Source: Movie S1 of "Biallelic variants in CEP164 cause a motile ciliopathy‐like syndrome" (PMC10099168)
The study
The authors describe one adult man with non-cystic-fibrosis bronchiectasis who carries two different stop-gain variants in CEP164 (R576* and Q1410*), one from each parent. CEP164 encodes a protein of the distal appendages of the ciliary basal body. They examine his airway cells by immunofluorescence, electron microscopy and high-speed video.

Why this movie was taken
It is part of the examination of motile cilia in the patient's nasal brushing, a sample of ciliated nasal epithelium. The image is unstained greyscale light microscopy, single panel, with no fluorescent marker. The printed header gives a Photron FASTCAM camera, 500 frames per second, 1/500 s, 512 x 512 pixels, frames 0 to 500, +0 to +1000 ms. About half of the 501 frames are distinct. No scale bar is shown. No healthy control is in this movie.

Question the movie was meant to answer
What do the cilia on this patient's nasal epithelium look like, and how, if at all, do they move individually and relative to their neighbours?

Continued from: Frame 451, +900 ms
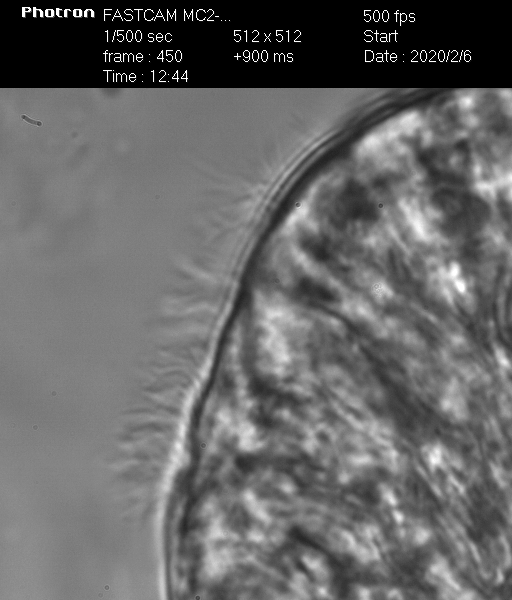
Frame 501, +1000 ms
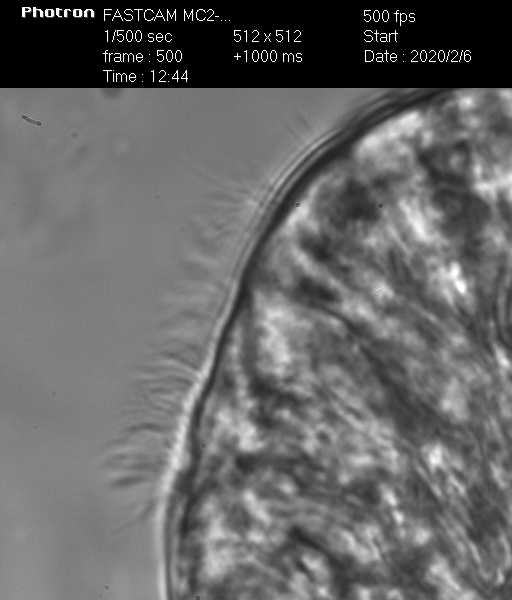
The cilia are still beating as the recording ends, and the upper middle patch finishes in another slow return. Its shafts are straight at 900 ms, mostly outstretched at 916 ms, arch by 934 ms and hook near 950 ms while moving toward the upper curve, with only a weak swing of the lower shafts near 976 ms. Over the second, its upper shafts swept near 26, 140, 278, 388, 537, 660, 772 and 892 ms: about one beat per 124 ms, or 8 Hz, with intervals of 110 to 150 ms.

The dense cilia and the upper part of the lowest group sweep together around 924 to 950 ms, and the upper curve near 934 ms and again at the very end. The upper curve's sweeps, about 89 ms apart on average, give roughly 11 Hz. Such unequal rates explain why patches keep meeting and parting.

The patient's cilia are thus motile, unevenly distributed and alike in stroke direction, but agree only locally and briefly and show no sustained metachronal wave. Without a control, coverage or coordination defects cannot be attributed to CEP164.

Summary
Multiciliated nasal cells dock basal bodies at the apical membrane, grow axonemes from them and bend these with dynein to move fluid. CEP164 helps with docking and the start of growth. In this patient, cilia had formed along much of the border but not evenly: dense in the middle and lower parts, sparse on the upper curve, apparently absent at the lowest stretch.

Cilia changed lean and curvature within about 20 ms while the tissue barely moved, so active bending is the likely cause. The beat was asymmetric, most clearly in the upper middle patch: a sweep of about 20 ms toward the lower border, then a return of about 100 ms toward the upper curve, with a hooked tuft at the turn. Every patch swept fastest toward the lower border. Upper middle cilia beat near 8 Hz, upper curve cilia near 11 Hz, and the dense and lowest cilia near 9 and 10 to 12 Hz. Beating continued to 1000 ms.

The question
The movie answers in large part. The cilia are slender, unevenly distributed and motile, and their quick sweep, probably the effective stroke (in tracheal cilia the effective stroke is the fast one, PMC6197291), points the same way along the border. Adjacent shafts move together, but the likeness fades within about two cilium lengths. Several patches swept almost together near 537 ms, and most of the border did between about 615 and 665 ms. Sweeps stepped from the upper curve down near 372 to 388 ms, but from the lowest cilia upward near 620 to 660 ms. Between upper middle and lowest cilia, phase agreement was no better than chance. I saw no sustained metachronal wave; unequal rates alone would prevent one. Each cilium's full waveform remains unresolved because shafts overlap in depth. Temperature is not stated and there is no healthy control, so neither the rates nor the poor coordination can be called abnormal from this movie alone or assigned to CEP164.

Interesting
The lowest border stays bare at every phase. It could belong to non-ciliated cells, cells that lost cilia during disease or brushing, or cells that failed to dock basal bodies. I am fairly sure cilia are not visible, unsure why. Focus stacks, then staining for acetylated tubulin, basal bodies and CEP164 in patient and control brushings, would separate these.

Stroke direction is shared while rate is not. Basal bodies may therefore be aligned normally while cells set their own pace, perhaps because dense cilia are needed for fluid to lock neighbours together. Confidence is moderate for the observation, low for the cause. Longer recordings at fixed temperature, with beat rate mapped against cilia density in patient and control, would test it.

Faint out-of-focus bodies in the fluid end the second where they began. Net transport may be weak despite beating, but they lie far from the cilia and may be stuck to glass. Confidence is very low; tracking beads close to the tips would measure flow directly.

